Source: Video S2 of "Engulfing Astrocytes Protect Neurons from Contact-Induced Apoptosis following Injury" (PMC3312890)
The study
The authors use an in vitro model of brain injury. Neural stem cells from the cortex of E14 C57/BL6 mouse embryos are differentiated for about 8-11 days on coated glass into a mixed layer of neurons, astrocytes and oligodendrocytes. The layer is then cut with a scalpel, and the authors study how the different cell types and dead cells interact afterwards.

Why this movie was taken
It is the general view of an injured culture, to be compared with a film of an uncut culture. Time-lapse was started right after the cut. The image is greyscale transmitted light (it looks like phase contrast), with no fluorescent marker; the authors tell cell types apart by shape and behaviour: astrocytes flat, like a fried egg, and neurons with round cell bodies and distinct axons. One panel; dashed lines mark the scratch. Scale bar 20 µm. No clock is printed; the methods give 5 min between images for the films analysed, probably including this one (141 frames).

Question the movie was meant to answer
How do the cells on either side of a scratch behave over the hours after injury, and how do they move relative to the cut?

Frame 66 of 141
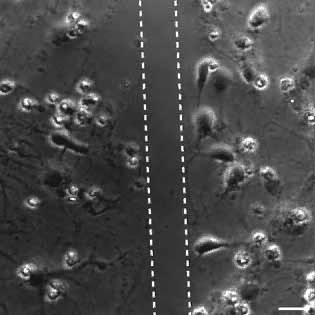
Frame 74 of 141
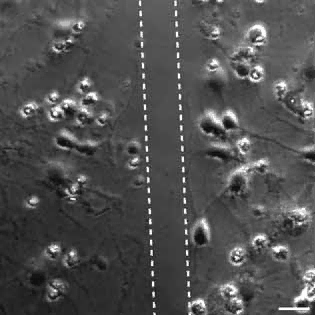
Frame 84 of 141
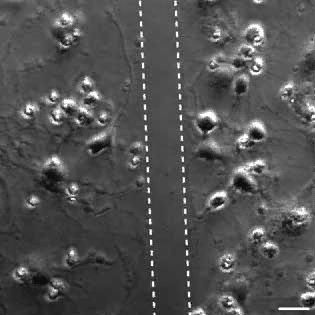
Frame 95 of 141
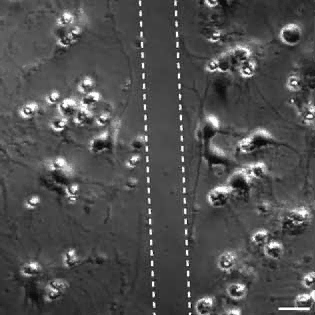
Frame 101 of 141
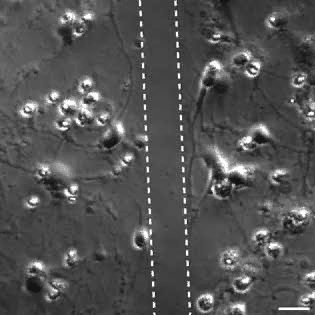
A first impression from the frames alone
Neurons use the wound boundary as a two-way path, and this axis develops over hours. Neuron-like cells first probe toward the cut. Later they run along it in both directions, meet, reverse and separate, and no soma enters. The notes' estimate of along-cut to across-cut motion near the right edge rises from about 1.1 early to about 3.3 late, stays near 1.2 farther away, and is about 1.1 in the uncut film. The late onset is the unusual part. A passive barrier should redirect cells as soon as they reach it, whereas a track that is laid down or matures would strengthen with time. This is one field with few cells, and the fixed lines fit the scratch better later, so some of the early near-parity could be registration error.

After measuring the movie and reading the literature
Neurons run both ways along a cut edge
After a scalpel cut, six of seven tracked cells travelled along the edge without entering the gap, as the authors had reported in general terms; in this film the habit grew over time, but one other cut culture did not show steady growth and the cause is untested.

First, what could not be tested. Whether the edge itself matures requires cells followed before and after they reach it, in several cultures. Here only two right-margin tracks allow that, and neither coating nor fibres are labelled. Cause is therefore open.

What is seen is clear. Six of seven tracked cells ran mainly along the cut and none entered the gap; two reversed within their tracks, and one pair of tracks may be a single cell. Runs went both ways on the right, and one cell went up and back on the left. The uncut film shows no common axis (ratio 1.00).

The axis does strengthen in this film. At 8-20 µm, clear of the drawn dashes and of the early drift, along/across flow goes from 1.12 in frames 29-52 to 1.52 and 1.64 after frame 80. This is smaller than the quoted 3.3, is not strictly limited to the margin (25-45 µm rises from 0.93 to 1.35), and late right-margin soma paths come from only two or three cells.

Part of the early near-parity is approach. The two leading cells begin 22-32 µm away, come within 17 µm at frames 28 and 34, and have higher ratios after arrival than before (2 of 2). Their processes lie along the edge soon after. But neither soma is promptly redirected: one waits about 18 frames before its run and the other never runs. The flow ratio also keeps rising after they arrive. Both facts go against a simple barrier and keep a maturing route possible.

Evidence for such a route is mixed. Cut-parallel structures accumulate on both margins, unsteadily, but the measure includes the migrating cells' own processes. The one left run had no visible line until its own leading process came. The second cut film, remeasured with its correct 10 µm bar, has only a weak axis at 6-15 µm (1.02-1.19) and no steady rise; it counts weakly against generality.

The general phenomenon is in the source: text, this film's legend and Fig 1B say neurons move and grow along the cut without crossing it. PMC3567017 repeats it. What remains new is descriptive: reversals by individual cells and a rise with time in one field. Arrival plus later, faster cells is my favoured account at about 50%; a process-built route is about 25%.

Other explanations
1. Margin-parallel neurites or glial processes accumulate and guide later cells (about 25%). For: edge-parallel structure at 3-9 µm goes 0.66-0.79 to 2.2-2.7 (right, unsteadily, with 1.62 and 0.87 between) and 0.28-0.43 to about 1.5 (left, also unsteady); long processes lie on the right margin in frames 93-96 before D runs there; the ratio rises after arrival. Against: G, the 1 track testable, had no visible line before its own process (contrast about zero until frame 80, -1.2 at 81-86, -2.0 at 89-94, -6.7 at 97-102); no steady rise in S5. The structure measure includes the runners' own processes. Guidance is untested.
2. Sampling of a few cells (about 20% as the whole cause; contributes in any case): late right-margin path is D, E and F only, possibly two cells.
3. Culture-wide change in motion (included in the best account): supported by the 25-45 µm rise, not by the flat 40-80 µm band.
4. Registration or drawn lines (under 5%): the rise persists at 8-20 µm and after frame 12.
5. Soluble wound attractant: could explain approach, does not by itself explain two-way runs; untested.

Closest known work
Nearest: PMC3567017 (passages opened), same group and model. Same: neurites grow along scratches, neurons actively migrate towards and along the injury without breaching it (Fig 1, Video S1, cited in its text; figure not viewed). Left as new: two-way runs and reversals in individual cells, and the rise of the axis with time in one film; neither is in the passages I read.
PMC3312890 (opened): same general claim from this film.
PMC4533601 (term search, abstract passage only): laminin stripes align neural stem cell progeny; no wound or time course seen.
PMC3819464 (term search, introduction only): permissive and inhibitory micropatterns; general analogue.
PMC6884852, PMC7048778 (search abstracts, not opened): contact guidance on gratings.
Eight searches gave no maturing wound-edge track for neurons; weak evidence of absence.

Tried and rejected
- My first report scaled S5 with a 20 µm bar; its legend says 10 µm. The S5 '3-15 µm' figures of a check (1.29, 1.84, 1.64, 1.60, 1.55) are really about 1.5-7.5 µm and partly dash-contaminated. Remeasured in a check: true 6-15 µm 1.02, 1.19, 1.07, 1.18, 1.10; true 3-7.5 µm 1.25, 1.64, 1.44, 1.47, 1.49 (first two ranges 1.14-1.37 and 1.31-1.96 overlap slightly). There may be an early step, but no steady rise; S5 thus counts only weakly against late onset.
- 'Prompt redirection' withdrawn: 0 of 2 somata show it.
- Frame bootstrap treats frames, not cells, as the sample.
- Block-wise 4-20 µm: 1.28, 1.29, 1.31, 1.39, 1.69, 1.57, 1.52, 2.28, uneven. Left 4-20 µm: 1.15, 1.28, 1.38, 1.30, 1.12, 2.00, 1.46, 1.66; highest during G's run, with no steady trend.
- Right-half registration drifted with the cells (about 15 px by the end); not used as a glass reference.
- Ratios in the gap and within 5 µm of dashes (3-32) rejected.
- Dark-line detector on the right is confounded by somata.
- Tracks by eye; D passes through a crowd at 108-120 and its identity is uncertain. A check stopped with an error after A and B; completed in a check.

